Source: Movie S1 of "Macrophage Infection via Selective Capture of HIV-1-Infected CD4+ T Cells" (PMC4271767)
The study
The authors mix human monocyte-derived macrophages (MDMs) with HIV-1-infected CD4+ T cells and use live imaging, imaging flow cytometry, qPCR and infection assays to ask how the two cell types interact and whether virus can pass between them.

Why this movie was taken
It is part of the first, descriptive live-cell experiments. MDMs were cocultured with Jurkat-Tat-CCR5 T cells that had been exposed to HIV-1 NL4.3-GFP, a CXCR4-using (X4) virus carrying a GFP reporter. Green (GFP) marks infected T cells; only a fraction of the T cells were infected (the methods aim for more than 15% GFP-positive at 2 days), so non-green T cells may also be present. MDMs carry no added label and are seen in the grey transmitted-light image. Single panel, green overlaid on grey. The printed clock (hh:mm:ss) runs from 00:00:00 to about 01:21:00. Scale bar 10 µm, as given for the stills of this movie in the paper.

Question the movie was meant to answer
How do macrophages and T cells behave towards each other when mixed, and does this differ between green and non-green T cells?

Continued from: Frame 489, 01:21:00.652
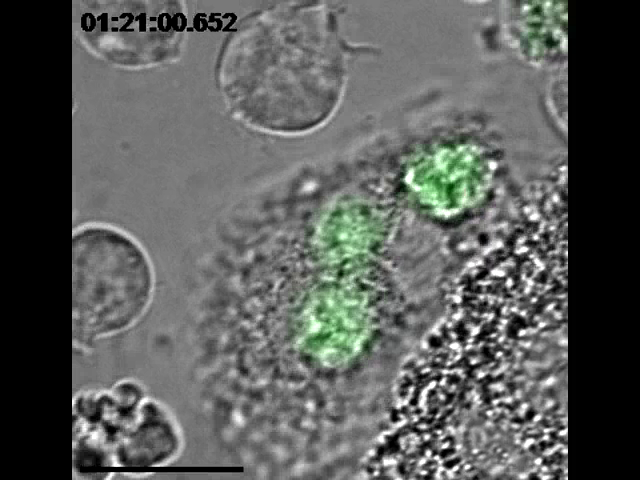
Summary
One macrophage repeatedly probed nearby T cells and probably engulfed three HIV-1-infected, GFP-positive ones. Its tools were ruffles, thin veils and body contraction, presumably driven by actin and myosin. The first infected cell met its lower end by 7 minutes and was probably inside by 17, although this macrophage already carried faint GFP at the start. The second was drawn to its shoulder by 12 minutes, bore the load as the macrophage pulled away at 14, and vanished among ruffles at 19, just as the macrophage's own GFP rose by about a quarter. The macrophage then respread with its cargo, which resolved into two GFP bodies by 60 minutes. It repeatedly pressed on the third infected cell between 35 and 52 minutes and lost contact each time. It then enclosed that cell in cup-like folds at 69–74 minutes and moved it inward by 81. Internal GFP faded by roughly a third from 21 to 64 minutes, much as it did in the still-free third cell, so bleaching explains most of the loss and digestion is not evident. Non-green cells were touched but never retained.

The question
The movie partly answers it. Macrophage and T cells contact each other often, but only GFP-positive cells appear to be captured. The third capture (69–74 minutes) is the clearest, and the frame at 81 minutes shows three GFP bodies within the macrophage's outline. The first two captures are less certain because of focus changes and the initial haze, though the two older bodies together hold about two T cells' worth of GFP. Non-green cells touched the macrophage repeatedly (about 14–22, 28–33, 42–44, 54, 64 and 72 minutes), yet remained outside. The other GFP-positive cells in view were not seen to reach this macrophage, so they say nothing about sparing; the third cell's failed contacts show only that infection does not ensure immediate capture. A companion movie with mCherry-marked R5 virus shows a similar pattern: labelled cells taken in while unlabelled ones touch and stay outside. Few macrophages and few targets still cannot establish a preference, closed phagosomes are not proven, and virus transfer or macrophage infection is not shown.

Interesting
1. A heavily blebbing non-green cell stayed unengulfed from 23 to 81 minutes, while smaller infected cells were taken. This is surprising, since macrophages in other work take up dying infected T cells far more than healthy uninfected ones [PMC10067447]. But it came only to the thin skirt after blebbing began, so it may never have had a full encounter. Infected cells may also lose the CD47 "don't-eat-me" signal through viral Vpu [PMC8406190]. Confidence is moderate that it was left, low on why. Test with annexin V, a caspase reporter, and phosphatidylserine or CD47 blocking, scoring outcomes per contact.

2. The third infected cell survived close contact by 43 minutes and again at 49–52, then was engulfed about 20 minutes later. Capture may need a threshold of receptor engagement, or the T cell may have changed. Confidence is high in the delay, low in its cause. Test with macrophage F-actin reporters and live death markers during repeated contacts.

3. Internal GFP persisted as compact bodies, for about an hour in the oldest, instead of spreading through the macrophage. That fits phagocytosis better than T cell–macrophage fusion, and T cells carrying NL4.3 Env showed no significant fusion with macrophages in another study [PMC9182568]. If the reporter is EGFP, which dims in acid, phagosomes may mature slowly, or closure may be incomplete. Confidence is moderate in persistence, low in mechanism. Test with pH-sensitive dyes, LAMP1 staining, confocal z-stacks and outside-accessibility staining.

